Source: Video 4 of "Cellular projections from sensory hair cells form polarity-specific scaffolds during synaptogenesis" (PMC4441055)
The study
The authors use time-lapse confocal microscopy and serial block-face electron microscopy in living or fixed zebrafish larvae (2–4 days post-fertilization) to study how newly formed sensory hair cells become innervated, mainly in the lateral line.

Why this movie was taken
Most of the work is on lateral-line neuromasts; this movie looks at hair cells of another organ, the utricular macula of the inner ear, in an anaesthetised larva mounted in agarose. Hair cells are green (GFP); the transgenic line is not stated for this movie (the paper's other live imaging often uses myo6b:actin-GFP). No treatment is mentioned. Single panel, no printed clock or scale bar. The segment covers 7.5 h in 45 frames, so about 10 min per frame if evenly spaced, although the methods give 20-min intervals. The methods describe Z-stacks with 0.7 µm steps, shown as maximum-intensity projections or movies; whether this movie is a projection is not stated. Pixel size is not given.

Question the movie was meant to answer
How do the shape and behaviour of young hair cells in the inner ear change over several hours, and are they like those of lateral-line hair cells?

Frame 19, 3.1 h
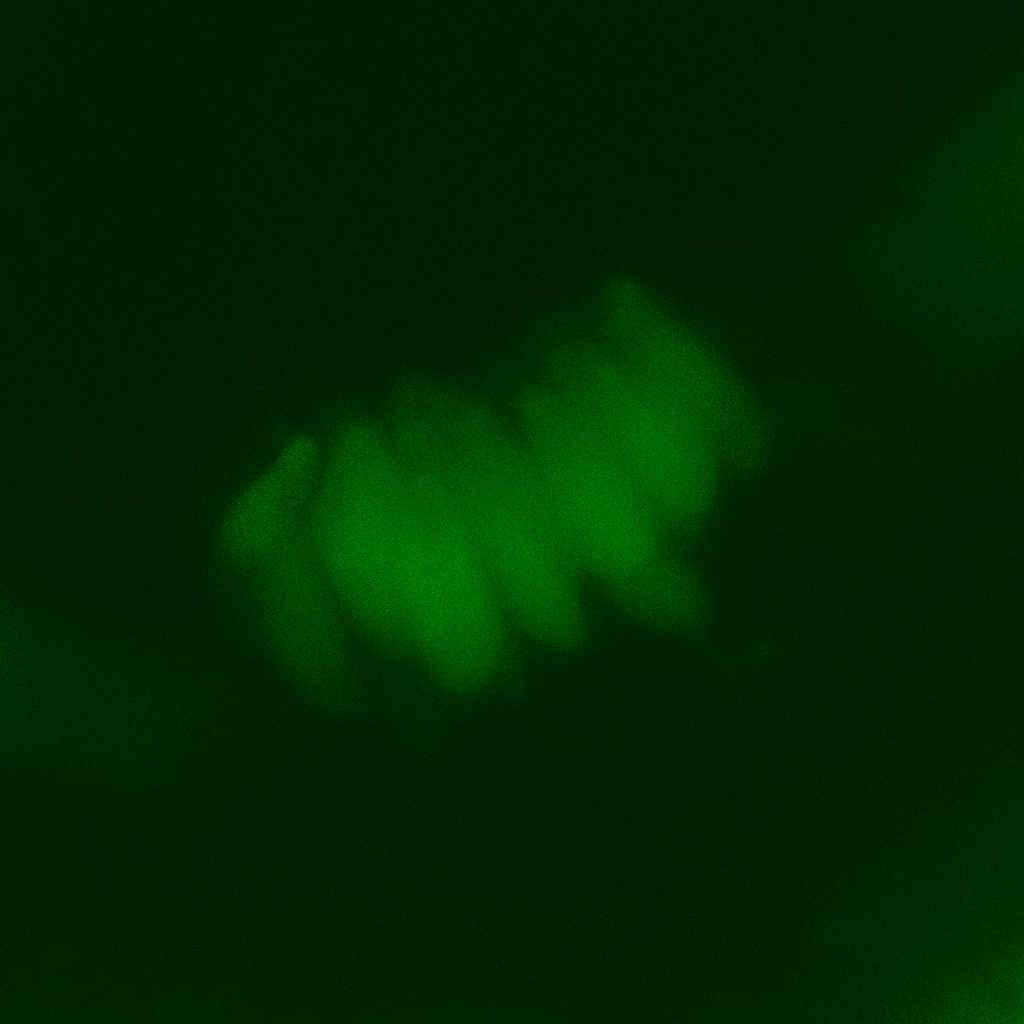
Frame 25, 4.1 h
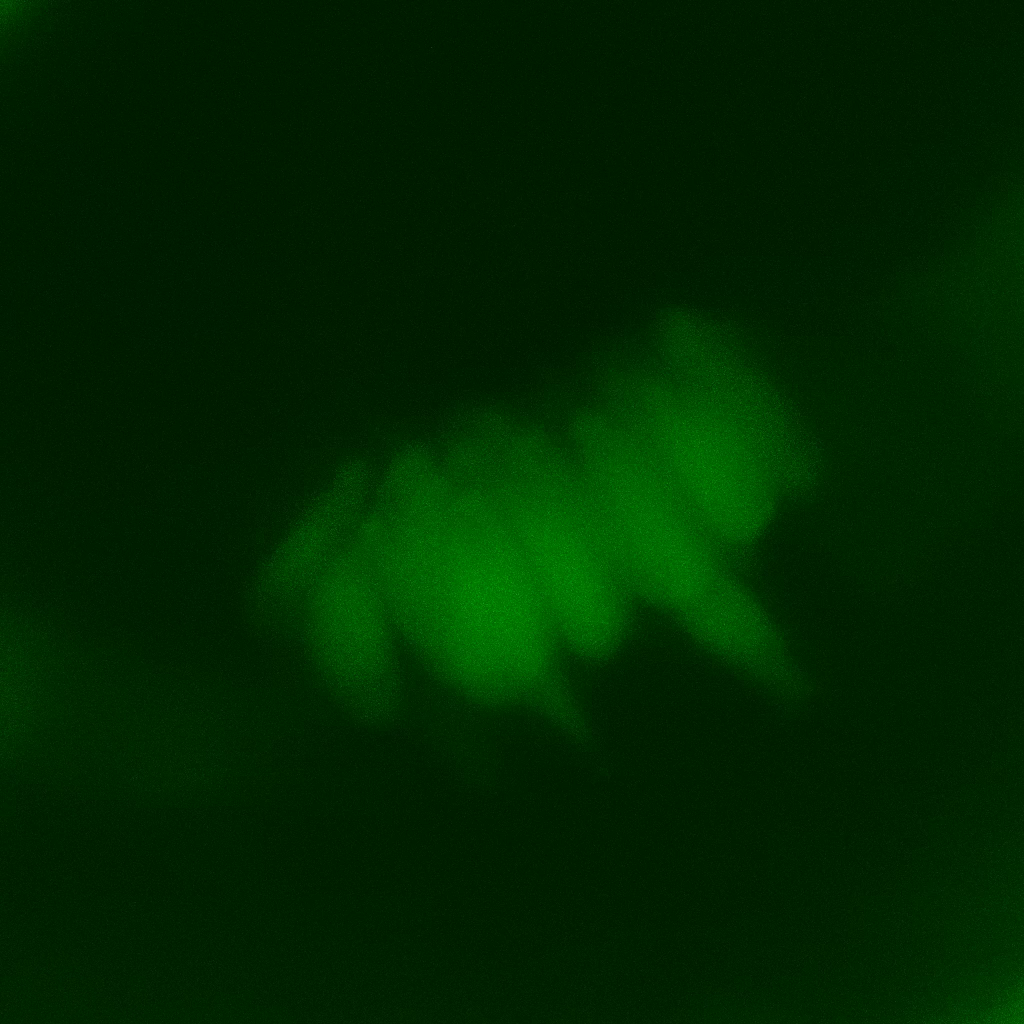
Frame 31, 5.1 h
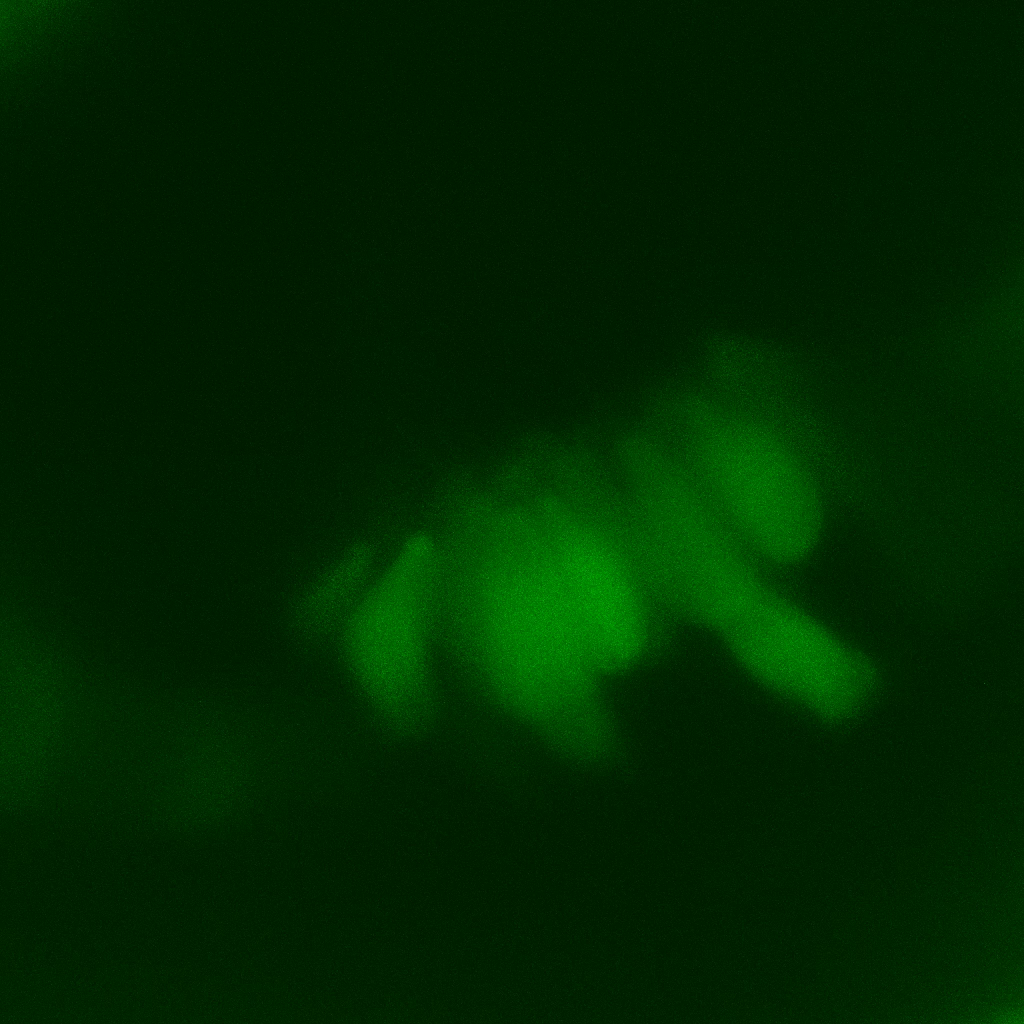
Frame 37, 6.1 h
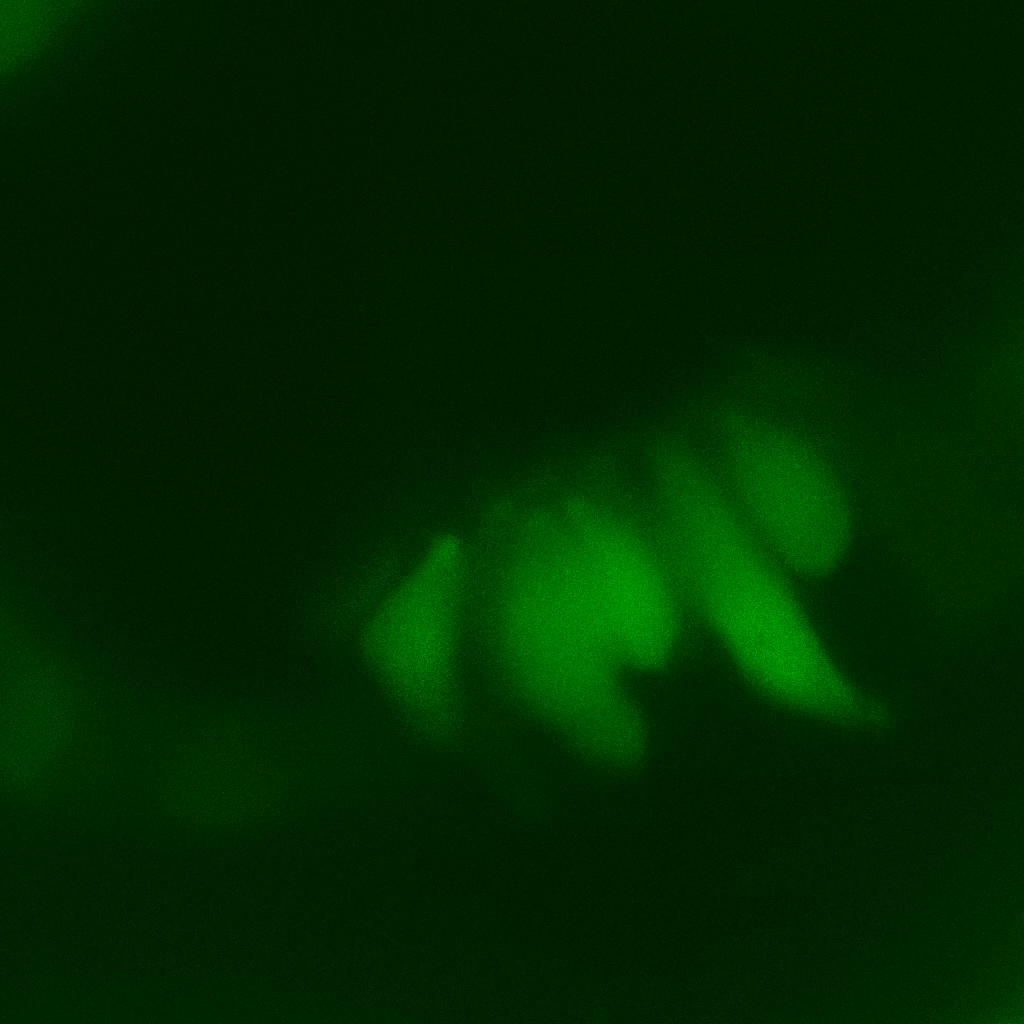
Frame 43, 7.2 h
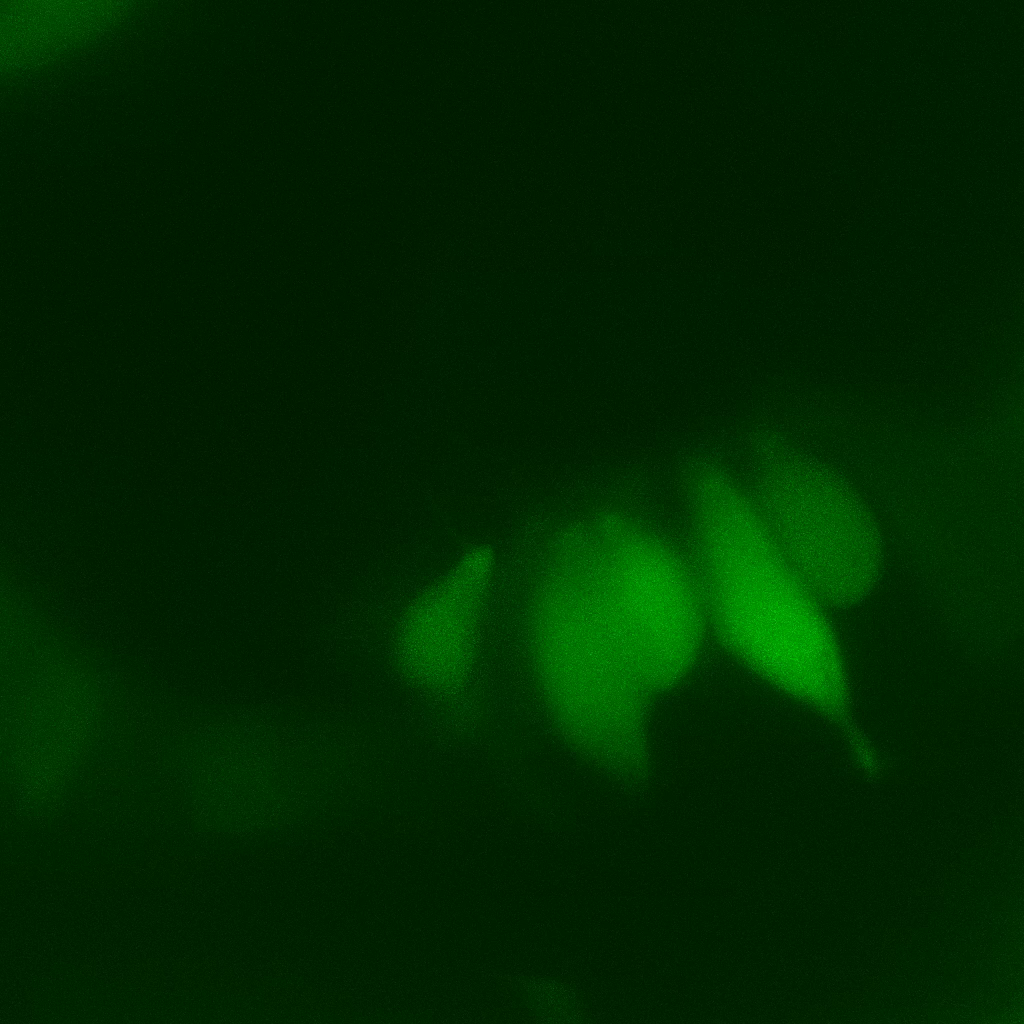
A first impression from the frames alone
The process alternates between a pinched neck-and-knob state and a filled spike or club at nearly constant reach. In the frames, a blunt base with a faint neck and distal swelling is seen at about 2.2-3.1 h. It refills to a spike by 4.1 h and a club by 5.1 h, and a thin neck with a small knob is seen again at 7.0-7.2 h. The tip stays at about the same distance from the body once drift is allowed for. Inference: the cell keeps a persistent thin tether and moves cytoplasm in and out of it, which differs from growth-cone-like extension and withdrawal. Peristaltic or pressure-driven volume transfer would be an unusual mode for a sensory epithelial cell. The late episode is clearer than the early one, where the cell was dim and perhaps out of focus.

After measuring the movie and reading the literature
Young ear hair cell's foot changes shape
In one young hair cell of a zebrafish inner ear, a foot-like projection is at different times a thin neck with a small knob, a thick club and again a thin neck, but its reach is not constant and the movie cannot show that one lasting thread is being filled and emptied.

Newly born hair cells put out a temporary projection from their base while nerve endings find them. The movie follows such cells in the utricle. The first reader saw one projection pinch, fill and pinch again at nearly constant reach, and proposed a permanent tether through which cytoplasm moves.

What cannot be tested comes first: without 3D stacks, a nuclear or membrane marker or a perturbation, the cause is unknown. The evidence is one cell, one movie and at most one cycle. The constant-reach test came out against the claim: measured from a neighbouring cell, the process shortens from as much as 191 px to 142 px at frames 40-41. With whole-cluster drift correction the change is smaller, and the neighbour becomes a poorer landmark late, so the size of the shortening is uncertain.

The shapes themselves are real. A weak distal knob is above every empty background patch in 14 of 14 frames from 8 to 21, although its bridge to the cell is intermittent and compression distorts it. At frames 31-33 the process is a club about 57-74 px wide. By frames 43-44 it is a sharp neck of 17-22 px with at most a slight knob. This late thinning belongs to this cell: a second process stays 65-82 px wide.

A single lasting tip is not shown. The separate knob disappears at frames 22-23, several tips appear at frame 36, and the final neck points at 50-57 degrees, compared with 31-42 for most of the knob period. Distal fluorescence lost late is more than four times the proximal gain; with unknown reporter and focus this is weak evidence against transfer.

The early 'refill' is confounded. Brightness steps at frame 24, and other cells fade or brighten with this one. I infer a changing depth or tilt. Later, the brightness peak moves back toward the apex, so movement of the soma or its contents remains a rival.

Video 6 gives a lateral-line parallel: a free neck and swollen end at frames 11-13, later a broad stump, with an outer end that moves greatly. Videos 2 and 3 do not clearly show it.

The paper already calls these projections clavate, dynamic and similar in the utricle, plots their volume, pictures a neck-and-bulb example and draws a swollen foot in its model. Only this cell's calibre time course is left, a utricular example of known behaviour.

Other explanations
1. Persistent tether with cytoplasm pumped in and out (first reader). About 6%. For: some process is always present; knob-like end before and after the club; body brightens as the process empties. Against: reach falls about 25% with the neighbour anchor; bearing moves and the separate knob is lost at frames 22-23; distal signal falls about 295k units at frames 33-45 while proximal rises only about 65k. The last point is weak because focus and reporter are unknown.
2. The soma or its bulky contents slide basally and return. About 10%. For: brightness peak lies 175-195 px from the apex at frames 31-33 and 115 px at frames 40-41, on a path of about 280-300 px. Against: no nuclear marker; early peaks contaminated by overlapping cells; in Video 6 the bulb lies distal to a nucleus-like dark zone. May coexist with the main explanation.
3. Pure focus, tilt or projection artefact. About 4% for the whole, perhaps 40% as a major contributor to the frame 21-31 'refill'. For: co-varying brightness of other cells. Against: late control.
4. The early spot belongs to another cell. About 2% as the whole explanation, perhaps 15% for the early episode alone. For: the bridge vanishes in some frames. Against: it reappears repeatedly.

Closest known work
Nearest: PMC4441055 (source; opened). Same: clavate, dynamic, size-changing basal projections, a neck-and-bulb example in Fig. 3G, and a statement that the utricle matches. Left as new: only a calibre time course for one utricular cell.
PMC5997450 (neuromast connectome; passages opened): restates dynamic basal projections at 5-15 h; no calibre dynamics in the passages read.
PMC6391022 (bleb fluid dynamics in zebrafish germ cells; passages opened): cytoplasm redistributes into a bleb with total cell volume unchanged; different cell and seconds rather than hours.
PMC7806267 (Rock and Roll; passages opened): nascent neuromast hair cells become bottle-shaped by an apical protrusion; opposite end, earlier stage.
PMC6584357 (spinal neuron basal protrusions; search abstract only): transient basal protrusions in neurons.

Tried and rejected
First registration script failed on a library argument, replaced by plain cross-correlation; cumulative drift 105 px vertically, 191 px horizontally.
Whole-cluster anchor alone was rejected as the only reach test: the round neighbour drifts up to 22 px vertically and 20 px horizontally against it by the end, so both anchors are reported.
Widths near the apex hit the 120 px sampling limit.
Fixed-box brightness of the second process falls late (40 to 14-25), which taken alone goes against its being a stable control; its position shifts, so a tip-referenced width was used.
Video 6 column thickness merges with neighbours near the body; only the free neck and bulb at frames 11-12 were used.
Volume was not inferred from brightness: reporter, projection and pixel size are unstated.
Searches on utricular processes, neck-and-bulb shape and pearling returned nothing closer.

